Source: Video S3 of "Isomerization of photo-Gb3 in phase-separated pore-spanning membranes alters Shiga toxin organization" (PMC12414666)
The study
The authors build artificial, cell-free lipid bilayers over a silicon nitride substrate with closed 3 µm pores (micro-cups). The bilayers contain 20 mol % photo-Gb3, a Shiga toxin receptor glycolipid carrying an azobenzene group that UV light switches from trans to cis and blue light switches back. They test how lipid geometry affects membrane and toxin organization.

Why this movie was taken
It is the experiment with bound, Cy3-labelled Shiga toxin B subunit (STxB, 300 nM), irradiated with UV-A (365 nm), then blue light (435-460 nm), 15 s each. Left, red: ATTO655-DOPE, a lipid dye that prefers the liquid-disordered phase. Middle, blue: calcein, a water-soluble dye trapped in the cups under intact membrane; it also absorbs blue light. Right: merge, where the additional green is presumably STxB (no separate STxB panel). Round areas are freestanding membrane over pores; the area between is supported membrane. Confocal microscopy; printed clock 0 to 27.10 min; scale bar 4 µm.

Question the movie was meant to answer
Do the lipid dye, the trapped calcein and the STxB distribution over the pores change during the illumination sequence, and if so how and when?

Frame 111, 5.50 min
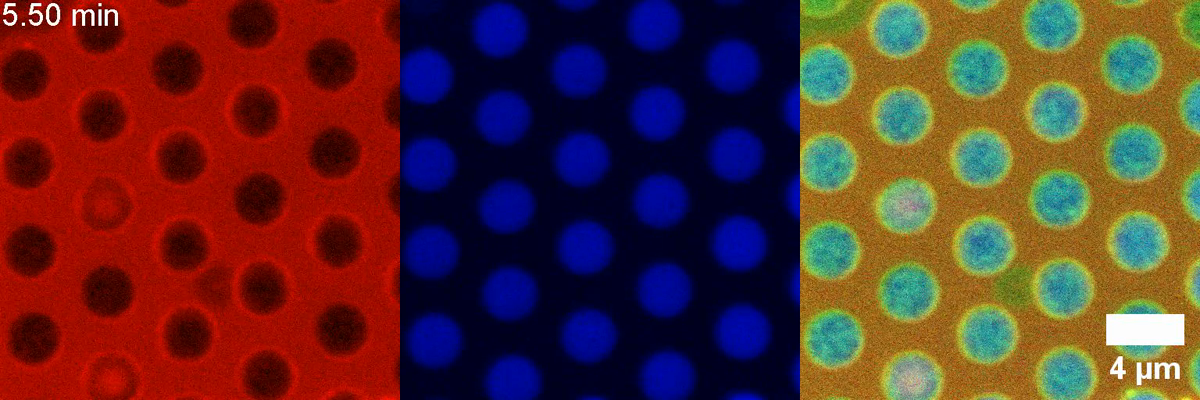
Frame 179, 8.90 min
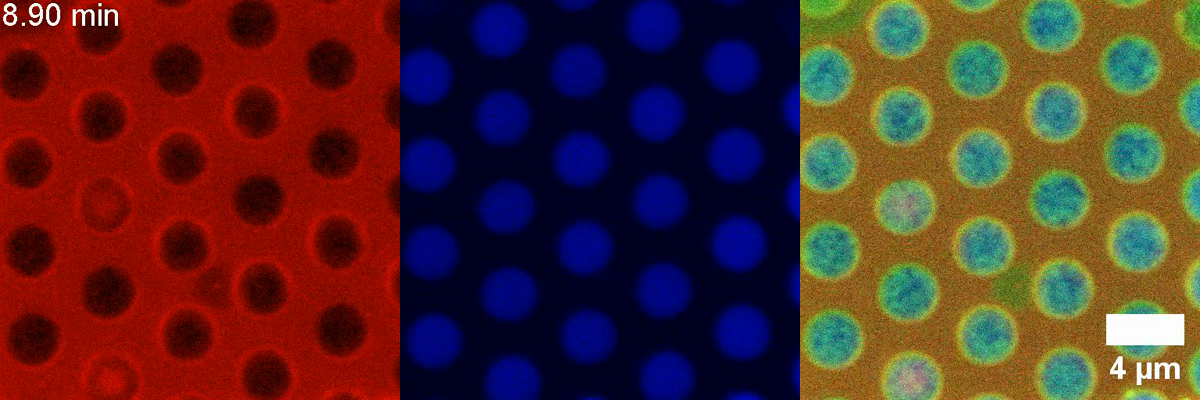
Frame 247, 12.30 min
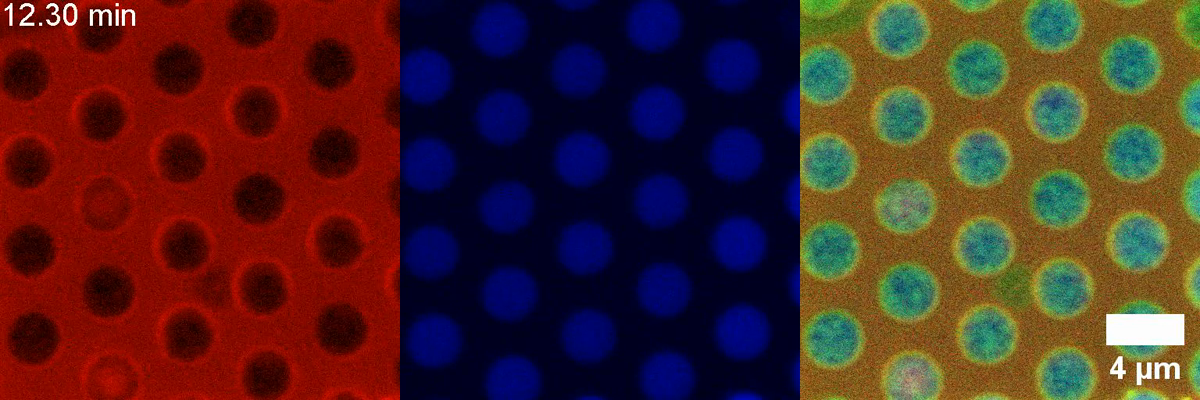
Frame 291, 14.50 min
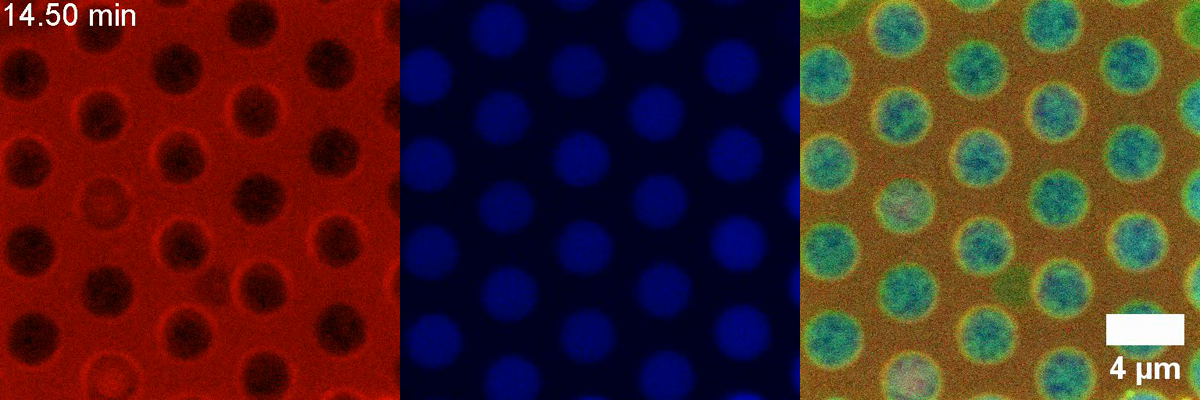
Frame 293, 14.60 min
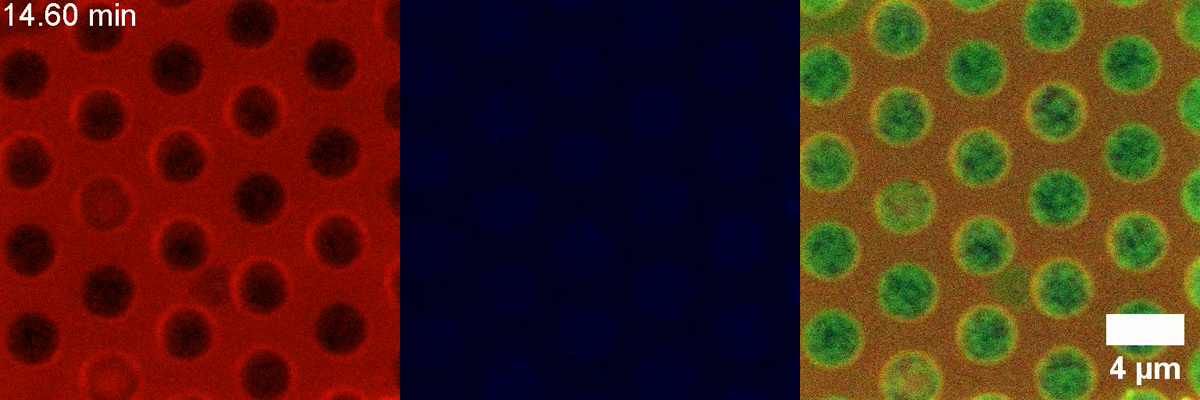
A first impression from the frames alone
Toxin patches form and disperse for 25 minutes without coarsening while their contrast slowly rises. Frames: gaps a few tenths of a micrometre wide open and close within about ten seconds. They do not merge into a large domain, and relative contrast grows from about three to about six times the level before UV. A weak matching pattern is present in ATTO655-DOPE. Knowledge: ordinary two-phase domains in a freestanding bilayer usually merge within seconds to minutes, whereas near-critical mixtures or microemulsion-like membranes keep transient structure. Inference: UV may have moved the toxin-covered Lo membrane close to a mixing boundary, with multivalent binding or curvature limiting patch size. A slow drift in composition (photo-oxidation, toxin loss) could raise the contrast. Dimming raises relative noise and must be subtracted.

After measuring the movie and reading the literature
Flickering toxin patches never grow; contrast slowly rises
In one experiment, Shiga toxin B on all 11 measured freestanding membranes broke after a UV flash into flickering patches too small to resolve, lasting about 5 s and not seen to grow over 25 minutes, as the authors report; their contrast relative to the fading signal also roughly doubled, for a reason this movie cannot settle.

The cause of the slow rise cannot be tested here: there is one toxin sample, with no temperature series, no bleaching control and no separate-channel scan. What can be seen is clear.

Before UV, Shiga toxin B covers each freestanding membrane almost evenly. One frame after UV the layer breaks into bright areas and narrow gaps that keep opening and closing to the end. The three-panel movie is shown at about gamma 0.5, as Fig. S7 states, so I used the near-linear zoom of the same pores (mmc5) and the squared merge. Shot noise does not repeat between frames. Consecutive-frame covariance is about zero on supported membrane, so it measures pattern only.

Contrast jumps at UV in 11 of 11 pores, dips in 11 of 11, rises from early to late in 11 of 11 (median 2.26-fold), then stops rising (up in 4 of 11). Lifetime stays near 4-5 s. Correlation half-width is 0.19-0.23 µm, no larger than synthetic sub-resolution texture; larger synthetic domains were recognised. So there is no visible coarsening, and patch size is unknown.

Several results speak against a simple strengthening. Absolute amplitude falls from early to late in 11 of 11 pores. At the blue flash calcein drops about 6-fold, pore toxin signal 16%, supported membrane about 8%, as a calcein leak would give. The largest such leak removes the jump at the flash. But it leaves a 1.74-fold rise in 11 of 11 pores, and contrast rises a further 1.2-fold after the flash in 11 of 11, when little calcein remains. Per-pore steps match only weakly (0.51). So leak is part of the answer at most; other fading background, toxin loss or composition drift remain open.

The lipid-dye match is positive in all 11 pores, simultaneous, and nearly constant in ratio from 4 to 27 min. Cy3 bleed-through is simplest; real co-fluctuation is not excluded. In the toxin-free movie lipid fluctuations burst after UV and fade; the no-photo-Gb3 movie shows a small rise too, in very dim pores, so it is a weak control.

Near-critical mixing, a known source of short-lived domains, is compatible but untested, and lifetime shows no clear lengthening as contrast rises. The paper already reports mobile clusters that do not grow or merge and ignore blue light (Fig. 4). The contrast trend and lifetime are what I did not find there.

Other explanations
1) Near-critical or microemulsion-like fluctuations with real composition drift (about 30%). For: transience, no growth, a weak real fluctuation before UV (lag1/var about 0.2 in pores, about 0 on supported membrane), rise continuing after calcein is gone (11 of 11). Against: lifetime shows no clear lengthening as contrast rises, absolute amplitude falls; temperature untested, size unresolved. 
2) Shot noise or dimming (<3%): excluded by lag-1 covariance and the supported-membrane null. 
3) Black-level over-subtraction (about 5%): variance extrapolates to zero at about +6 grey levels, not negative; no clipping. 
4) Out-of-plane membrane motion (about 10%). For: STxB, lipid and calcein signals vary in phase. Against: the calcein-to-STxB ratio stays 0.03-0.06 before blue and 0.02-0.03 after, despite a 6-fold calcein loss, which fits Cy3 bleed-through better; the authors cite high tension. Not excluded. 
5) ATTO match as lipid phase. The match is POSITIVE in 11 of 11 pores in every window tested (noise-free rho 0.71-1.0 in most; estimates above 1 in a few, mainly one bent pore, are estimator error), symmetric in time, with a ratio of 0.195 falling only to 0.173 from frame 83 to 543. Simplest: Cy3 bleed-through. Against that: both dyes dim at similar rates, so real co-fluctuation gives a similar ratio; a leak of about 0.1 fits the pore means better than the 0.17-0.20 slope; and the ratio is higher just after UV (0.36 to 0.22).

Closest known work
PMC12414666 (opened; the source) is the nearest: same persistence, mobility and lack of merging, qualitative. Left as new: the numbers (half-life about 4-5 s, unresolved size), the contrast trend in 11 of 11 pores of one sample, and the positive lipid-channel match. It describes its ref. 22 (immobile STxB clusters on photo-Gb3 SLBs) and Carter Ramirez et al. (immobile cholera toxin clusters); neither was opened. 
PMC2705791 (opened, passages): STxB clusters on planar membranes by scanning force microscopy, micrometre-sized and sometimes interconnected; no light switch. 
PMC9860714 (opened, passages): critical fluctuations spawn short-lived domains in ternary membranes; no protein or photolipid. 
PMC7297801, PMC8071800 (abstracts only): Gb3 acyl chain and STxB organisation.

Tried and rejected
Merge panel read directly: rejected, gamma about 0.5. Pre-UV pore variance as pure noise: rejected, since pores already fluctuate weakly (lag1/var about 0.2; STxB-ATTO r 0.26-0.29, time-shifted control about -0.02). ATTO as an independent lipid-phase check and calcein as a height reporter: rejected for likely bleed-through. Calcein leak as the whole cause of the rise: rejected by the post-blue rise in 11 of 11 pores. First cross-correlation script ran out of memory, redone by patches. Frames 42 and 293 dropped (illumination frames).

